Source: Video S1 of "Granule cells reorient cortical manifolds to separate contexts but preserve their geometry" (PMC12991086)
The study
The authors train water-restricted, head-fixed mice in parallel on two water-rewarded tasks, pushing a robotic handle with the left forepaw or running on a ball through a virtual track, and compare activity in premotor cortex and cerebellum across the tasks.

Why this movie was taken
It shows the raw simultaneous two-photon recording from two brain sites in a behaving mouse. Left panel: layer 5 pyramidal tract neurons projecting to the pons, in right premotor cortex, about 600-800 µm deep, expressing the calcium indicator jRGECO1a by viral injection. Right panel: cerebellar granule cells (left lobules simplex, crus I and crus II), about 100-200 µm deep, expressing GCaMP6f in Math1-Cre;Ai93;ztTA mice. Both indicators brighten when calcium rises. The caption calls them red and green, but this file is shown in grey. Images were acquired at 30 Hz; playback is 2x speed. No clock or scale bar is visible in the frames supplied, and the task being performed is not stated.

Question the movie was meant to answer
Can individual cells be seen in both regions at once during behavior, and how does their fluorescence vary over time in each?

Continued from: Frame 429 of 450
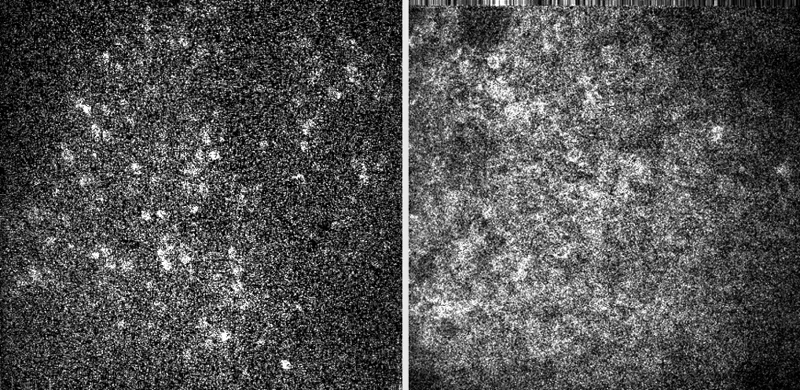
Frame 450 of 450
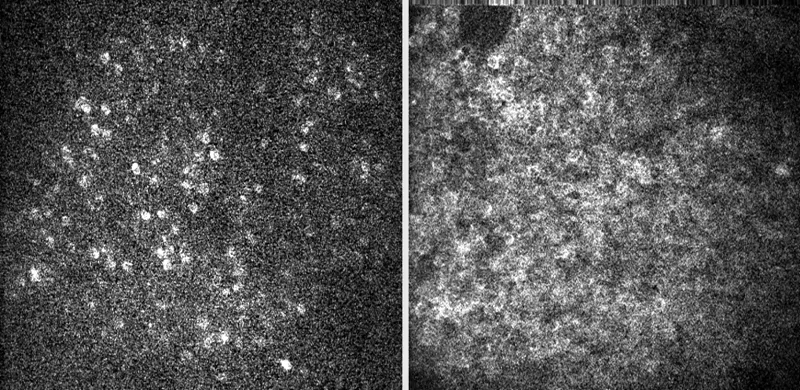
Pyramidal tract neurons keep a stable core active while a few cells change in opposite directions. The lower-margin soma and most of the central cluster stay bright, probably through continued firing. A soma in the outlying lower-left group strengthens, whereas one at the opposite margin fades gradually, as expected when a burst ends and jRGECO1a decays. The movie stops before the middle of this window, so the joint rise seen in the other excerpts has no chance to appear. The starting image is noisier, so the general early gain in clarity is not recruitment.

Granule cells are mostly quiet. The far-margin cell brightens twice to about the same level with a partial dip between, then is falling at the end, suggesting two pulses of mossy fibre drive. A neighbour nearer the edge dims and brightens again with the second. The ring-like soma near the vessel persists, which argues against wholesale focus loss.

Across five aligned excerpts, a small set of pyramidal tract neurons rises together at the same point, while granule cells more often dim, with a few exceptions. That shows shared timing to an event at both sites, but not that one region drives the other.

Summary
Pyramidal tract neurons in right premotor cortex excite the pons, whose mossy fibres mostly cross to the left cerebellum and drive granule cells; jRGECO1a and GCaMP6f report calcium at these two ends. The movie is a chain of 91-frame excerpts joined at frames 65, 156, 247, 338 and 429, about 3 s each if frames were acquired at 30 Hz, and cut short at both ends. Two excerpts overlap their predecessors: frames 156-182 repeat about 130-155, and 247-278 repeat about 215-246. Their mid-window moments are therefore only about 2 s apart in the recording.

A small set of pyramidal tract neurons rises together at mid-window in all five excerpts that reach it, near frames 20, 111, 202, 293 and 384, then fades. Between these moments neighbouring cells trade activity. Granule cells change more locally, but the sheet dims by about 4-6% after the rises at 111, 202 and 384, slightly after 20 and not after 293. A deep granule cell instead brightens just after four of the five.

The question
Yes, individual cells can be seen in both regions at once. Dozens of pyramidal tract somata stand out in any frame. Few granule cells separate from their crowded sheet in single frames, but averaging the movie resolves hundreds as rings. In cortex, about 17 of 251 measured sites rise at the mid-window moment in at least four of five excerpts, against about one expected from random timing; other cells fluctuate independently or fall. In cerebellum, bouts are local and staggered, and 55-69 of 372 sites dim after three of the five moments, more than rise. Fields stay registered laterally, but focus slips briefly, clearly at frame 384. The movie does not show the behaviour, so it cannot identify the event, the task or the direction of influence.

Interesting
1. The same pyramidal tract neurons respond to each mid-window moment, while many granule cells fall silent or dim. The event could be reward: granule cell activity that builds until reward and ends with it has been reported (PMC11343686, PMC12889654), and running alone raises granule cell activity (PMC3411825), so stopping could also explain the dimming. Confidence is high for the cortical timing, moderate for the granule dimming, low for its cause. Aligning both sites to reward and movement, with omitted rewards, would separate these.

2. One deep granule cell brightens just after the cortical onset near frames 111, 202, 293 and 384, but not 20. It may receive cortical input through the pons, or feedback from licking or movement. Confidence is high for recurrence, low for cause. Silencing pontine input during the event would test it.

3. The far-margin granule cell and the ring-like soma in the dim patch rise together near frames 64, 85 and 337, but apart at 115, 155 and 358. They may share part of their input. The cells around the ring-like soma largely keep their pattern when it brightens, so focus alone explains it poorly. Confidence is low; many aligned trials with a calcium-independent reference signal would test it.

